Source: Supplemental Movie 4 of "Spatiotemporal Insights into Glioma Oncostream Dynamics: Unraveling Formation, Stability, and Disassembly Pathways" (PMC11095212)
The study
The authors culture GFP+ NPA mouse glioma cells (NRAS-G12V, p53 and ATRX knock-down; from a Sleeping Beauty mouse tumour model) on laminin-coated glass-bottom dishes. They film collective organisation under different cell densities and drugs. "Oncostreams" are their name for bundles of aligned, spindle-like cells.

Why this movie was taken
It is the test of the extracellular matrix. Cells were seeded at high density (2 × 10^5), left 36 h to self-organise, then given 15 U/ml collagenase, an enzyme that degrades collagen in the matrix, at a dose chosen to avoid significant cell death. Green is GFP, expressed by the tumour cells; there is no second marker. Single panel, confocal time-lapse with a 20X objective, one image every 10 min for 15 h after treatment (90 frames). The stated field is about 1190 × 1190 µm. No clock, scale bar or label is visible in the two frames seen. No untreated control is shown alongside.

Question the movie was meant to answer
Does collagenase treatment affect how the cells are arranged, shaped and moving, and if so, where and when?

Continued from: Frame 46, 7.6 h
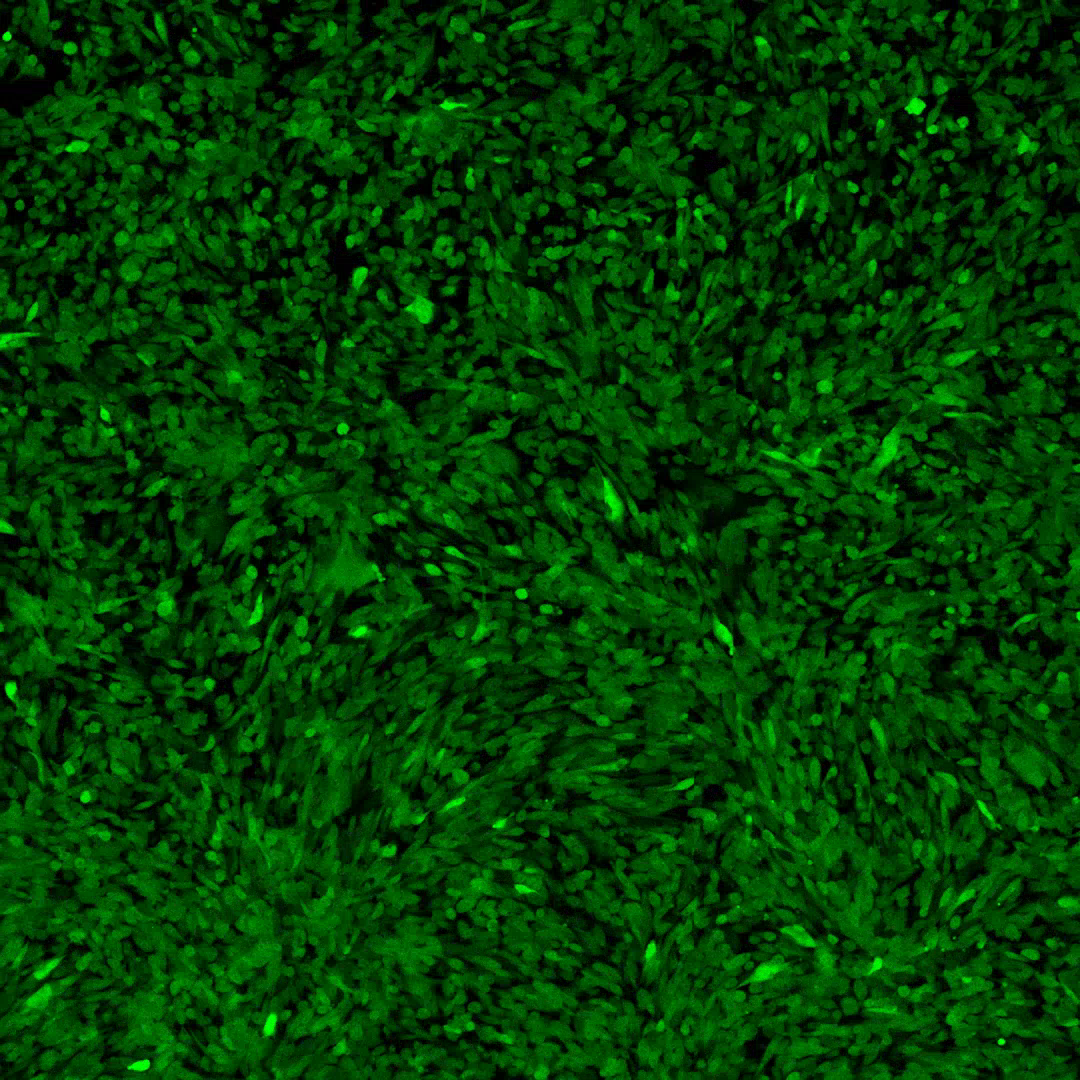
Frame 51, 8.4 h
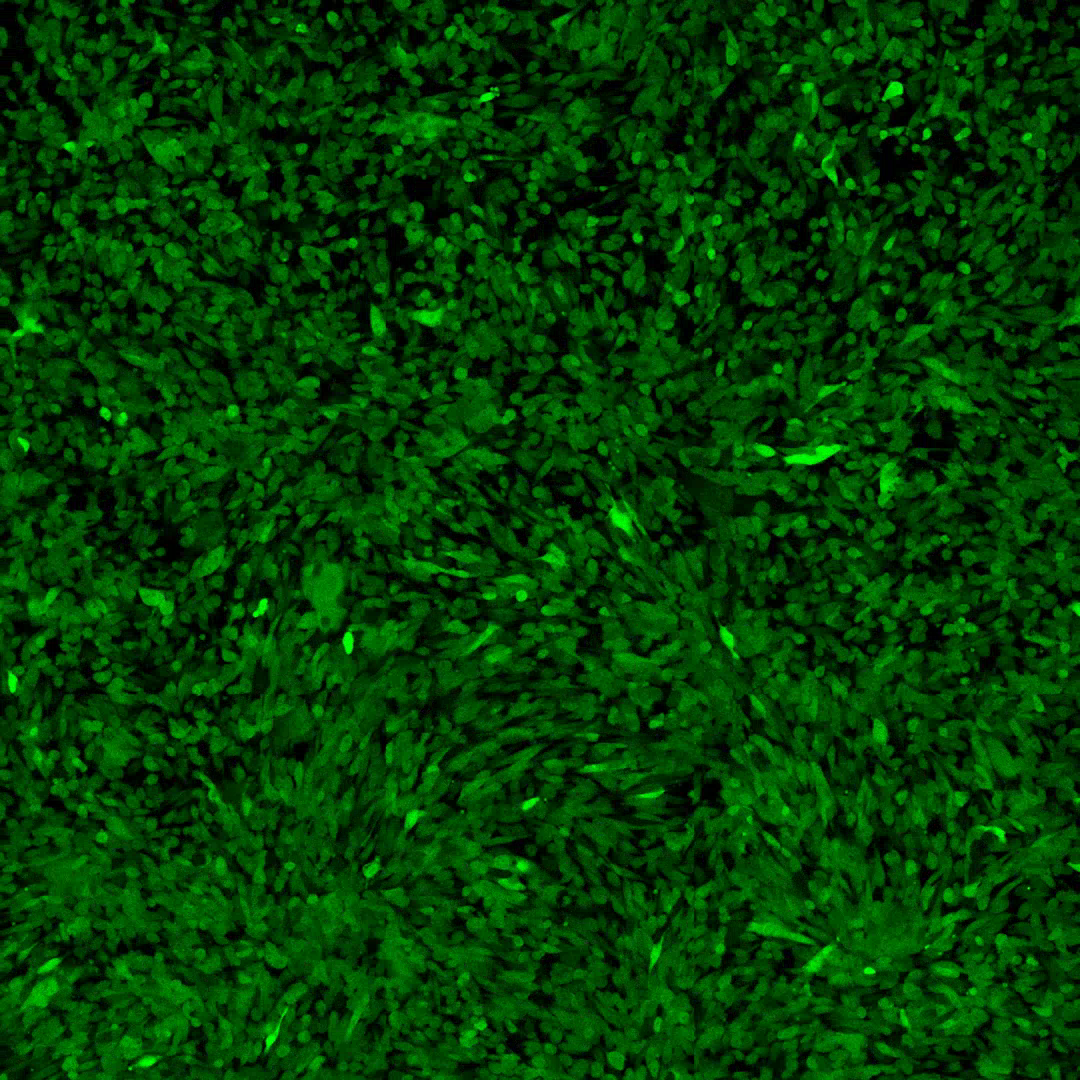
The upper glioma cells keep losing contact, and the gaps now form a connected patchwork from about 8.1 h, reaching the left side of the middle region. Cells there are mostly short or round. The lower arc can still be traced, mainly along its crown, but its left limb has lost more than half of the alignment seen at 2 h, and small spaces show in the crown and right part. Its weakening is well under way, lagging the upper cells by about three hours.

Where grip fails, neighbours can still repair the sheet. The left-hand giant cell retracts an edge by 7.8 h and exposes a gap with a concave border, as expected if actomyosin pulls it off weakened anchors. The gap is closed by 8.1 h, and the giant cell stays narrow and compact.

The bright spindle left of the central opening shortens into a thick, angular body, so its elongation at 7.6 h was temporary. Upper right of the opening, a triangular cell compacts and then stretches by 8.3 h. Polarity therefore still switches cell by cell, consistent with remaining laminin grip, though untreated cells might do the same.

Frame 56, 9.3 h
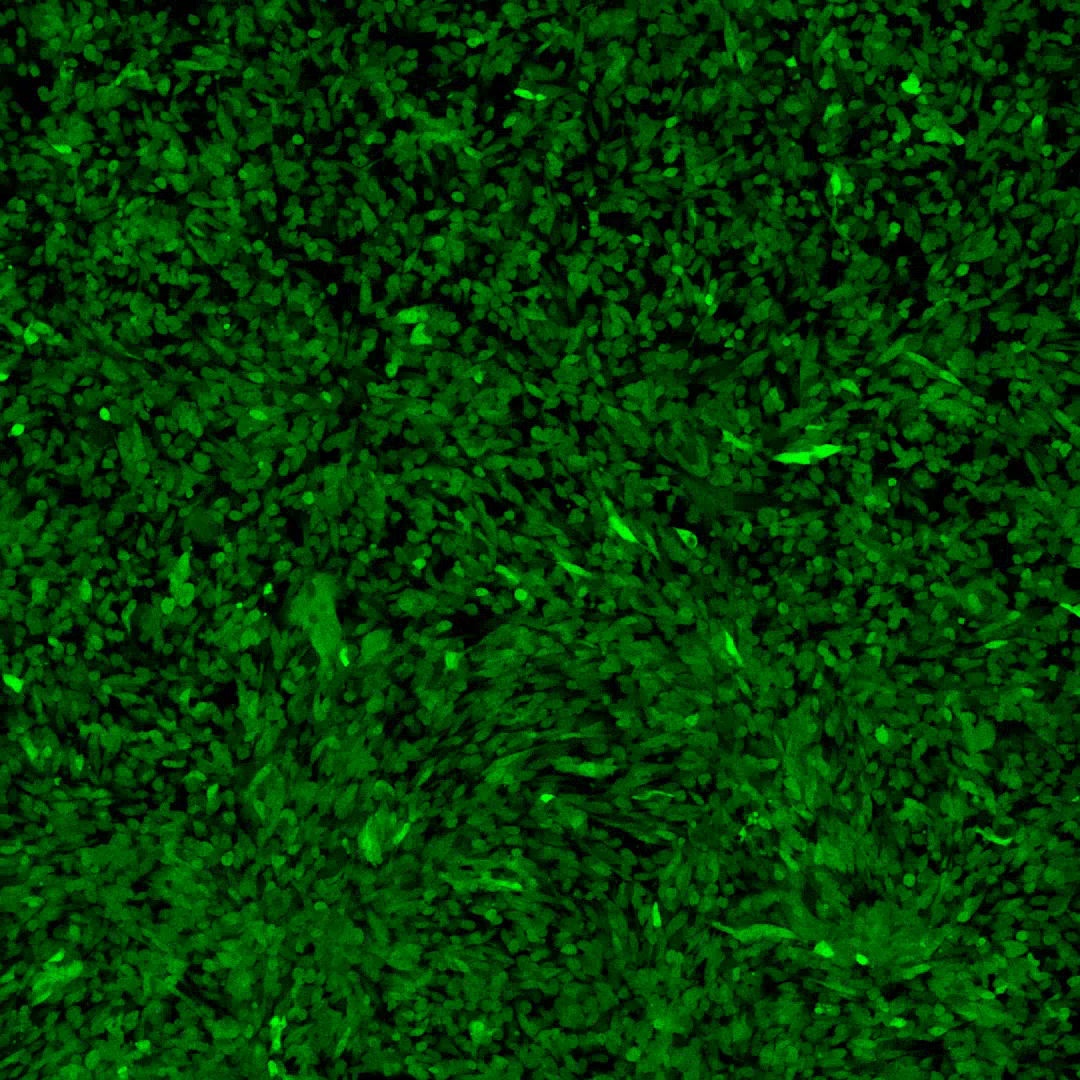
The upper glioma cells spread their spacing more evenly without recovering oncostream order. The large upper-middle gap is widest at about 8.6 h, then cells disperse into it, leaving many smaller spaces between short, mixed-axis cells. Random crawling on the remaining laminin would do this, since cells can fill open space without aligning; it suggests lost cohesion and polarity more than lost motility. Just below that gap, two bright cells converge and touch by 9.3 h.

Traction also persists farther down. The angular cell left of the central opening stretches back into a spindle from about 8.9 h, and the left-hand giant cell lengthens again. Near the opening, a ring-shaped cell appears by 9.1 h and persists, its GFP-free centre perhaps a large vacuole or an engulfed neighbour.

The lower arc is now losing alignment in both limbs, with the crown holding best until about 9.1 h, and a gap opens at its upper left border by 9.3 h. In its right part, small GFP-bright bodies cluster by about 9 h, suggesting that one cell there is dying, probably by apoptosis.

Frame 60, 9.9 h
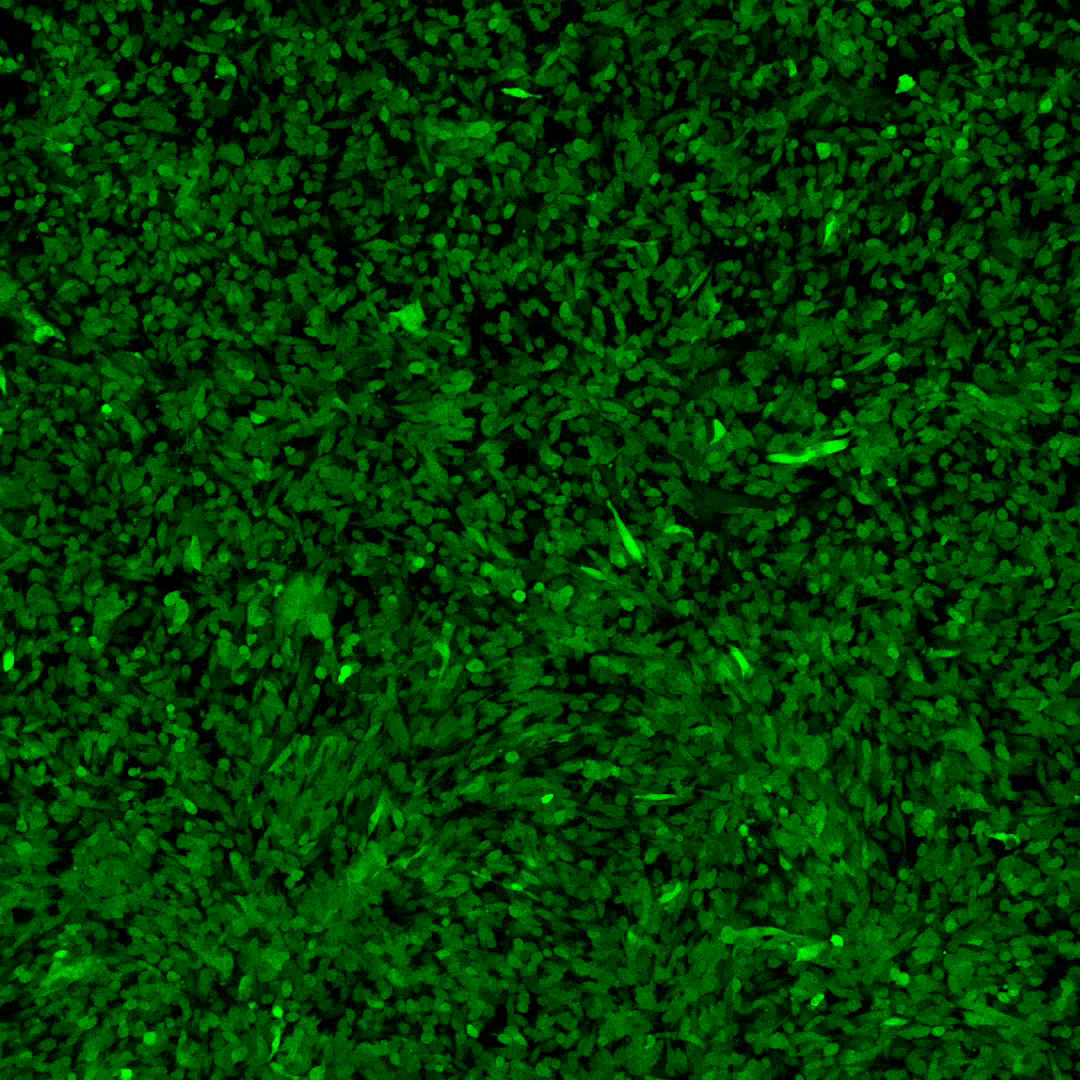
The lower oncostream arc keeps loosening, though unevenly. Its right limb and crown hold more short or oval cells with blurred alignment, whereas the left limb shows a fan of spindles, and a bright cell at its base lengthens along that axis by about 9.6 h. Gradual collagen loss may be wearing down alignment where neighbours brace each other least. The gap at the arc's upper left border has largely closed, so it was not a lasting breach.

Shortened neighbours do not stop individual cells polarising. In the upper right, a bright cell body appears to shift into its own thin process, mostly after 9.8 h, as if pulling itself along a remaining anchor. Left of the central opening, the spindle draws out a long thin tail, while the nearby triangular cell stays compact. The left-hand giant cell shortens again.

The small bright ring-shaped cell loses its hollow by 9.4 h and becomes a short spindle, making a stable engulfed neighbour less likely.

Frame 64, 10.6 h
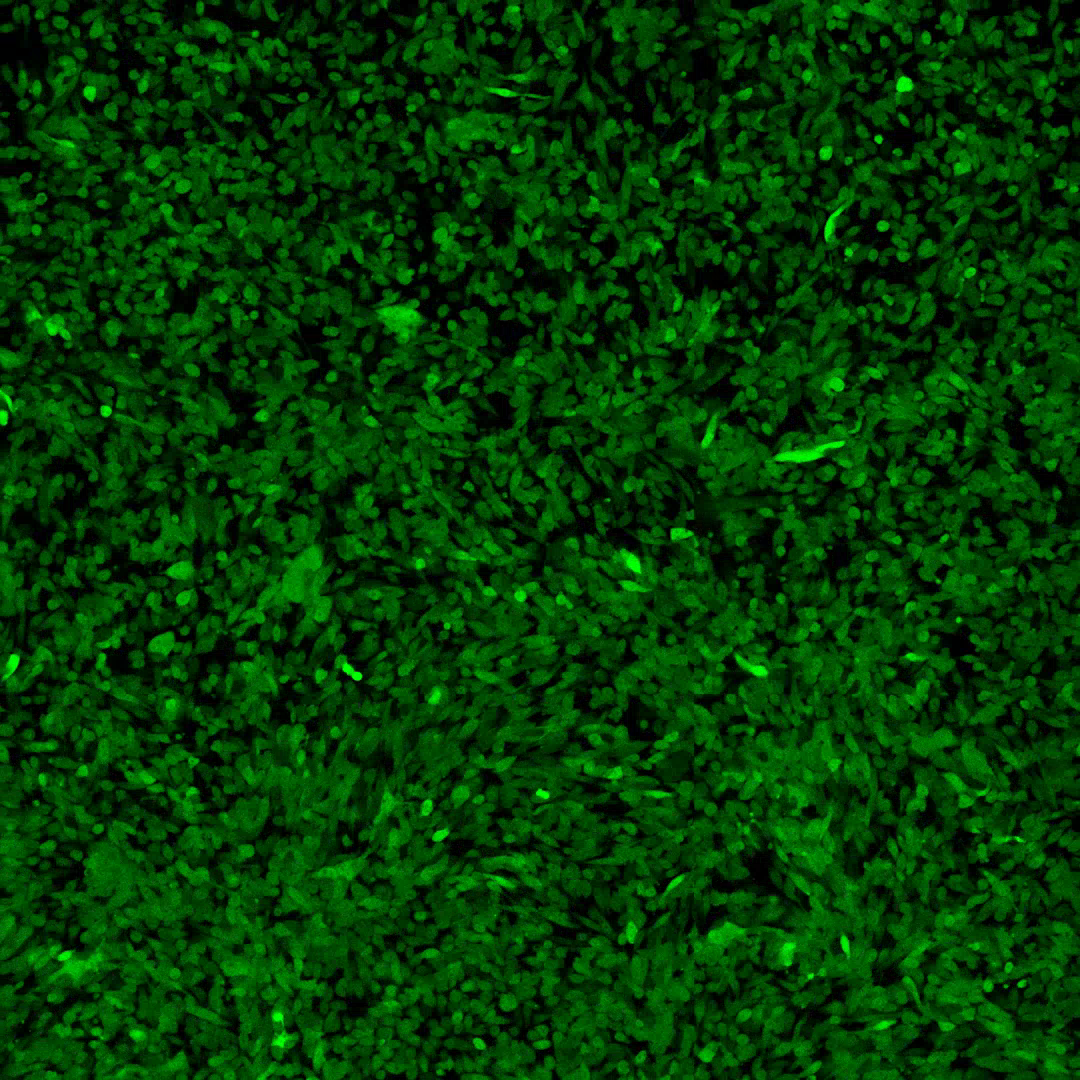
The oncostream arc loses more order, now in the left limb that had held out: its fan of spindles is still distinct at 10.3 h but blurred by 10.6 h, with more short cells among the long ones. Parts of the crown still share an axis, so alignment is fading rather than gone. Gradual loss of collagen-dependent grip fits, though a focus change could soften the pattern. Upper cells remain short and scattered, with gaps beside the bright angular cell.

Individual cells still cycle between extension and contraction. The spindle left of the central opening keeps its tail until about 10.3 h, then loses it and is compact by 10.4 h, as if its rear anchor released and actomyosin pulled it in. The nearby triangular cell does the reverse, becoming a spindle by 10.6 h, and the upper-right cell lengthens into a crescent. The left-hand giant cell narrows, while its bright neighbour becomes two-lobed, perhaps dividing or simply bending. Neighbours cover most of the dim cell in the central opening, showing that local gap filling continues.

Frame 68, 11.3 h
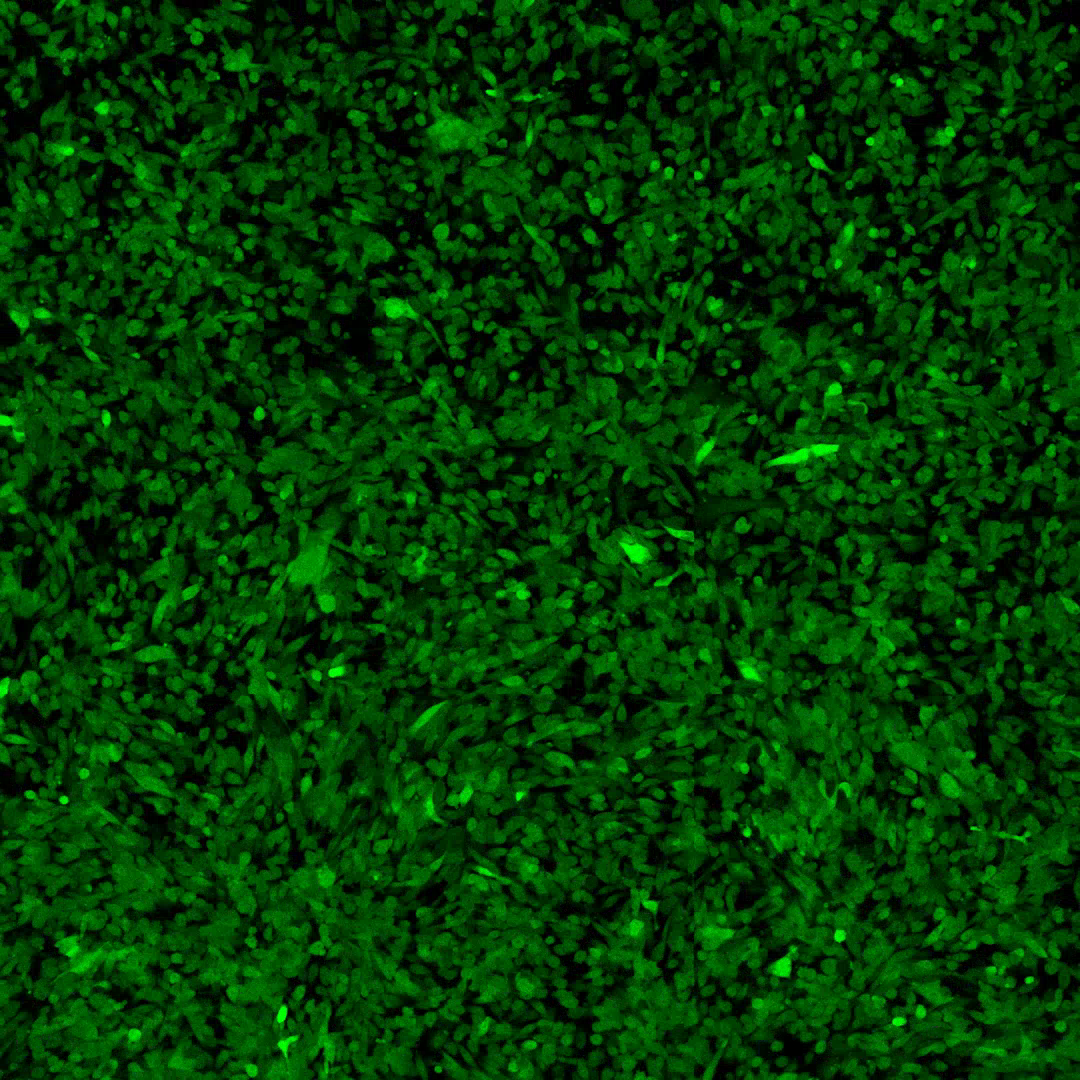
The lower oncostream arc does not rebuild its order. Spindles in the crown stand out more clearly at about 11.0 h, but this lasts some 20 minutes before the crown is blurred again at 11.3 h, and the left limb keeps only a few aligned cells. So brief a sharpening fits cell exchange or focus better than real recovery. A compact bright cell at the border of crown and limb still lengthens along the local axis by 11.1 h, so aligned neighbours and remaining laminin grip probably still guide single cells there.

The upper cells stay short and poorly aligned. Gaps join into a ragged band by about 11.0 h, and although cells partly cross it afterward, the space beside the bright angular cell grows as that cell contracts. The upper-right crescent breaks into a dimmer, irregular shape by 11.0 h, perhaps retracting, leaving focus or being damaged.

Contraction is not uniform. Below the central opening, one bright cell broadens into a ragged polygon while its smaller neighbour stretches between pointed corners. The left-hand giant cell spreads again, and its two-lobed neighbour becomes compact by 10.8 h, favouring bending over division.

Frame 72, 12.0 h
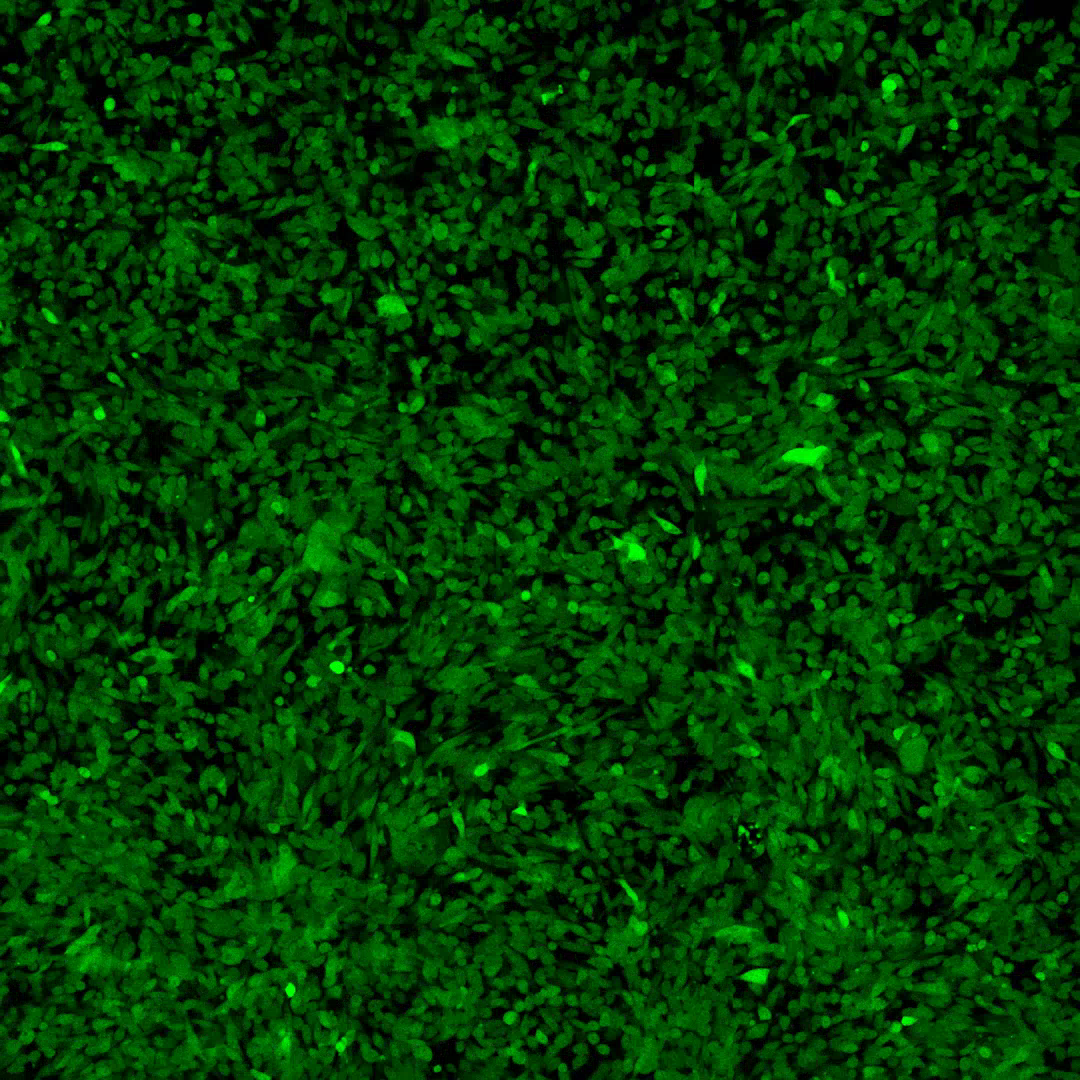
The upper glioma cells redistribute into their gaps again without rebuilding a broad oncostream. The large space beside the bright angular cell breaks into smaller ones, so the ragged band I described at 11.3 h was not a lasting split. A small group of long cells in the upper right shares an axis, clearest at 11.6 to 11.8 h, so local alignment is still possible there. The lower arc has almost dissolved: most of its cells are now short or oval, and only scattered spindles mark its old course.

Single cells keep renewing their polarity. Left of the central opening's upper side, a bright cell turns from an oblique to a steep axis, passing through a compact shape at 11.6 h, probably releasing old anchors before gripping new ones. Its spindle neighbour holds its length until about 11.8 h, then shortens and thickens, consistent with tail release and actomyosin contraction.

In the arc's right part, the small GFP-bright bodies seen since about 9 h spread into a distinct cluster by 11.8 to 12.0 h, as expected of an apoptotic cell falling apart. So local a death does not explain the wider loosening.

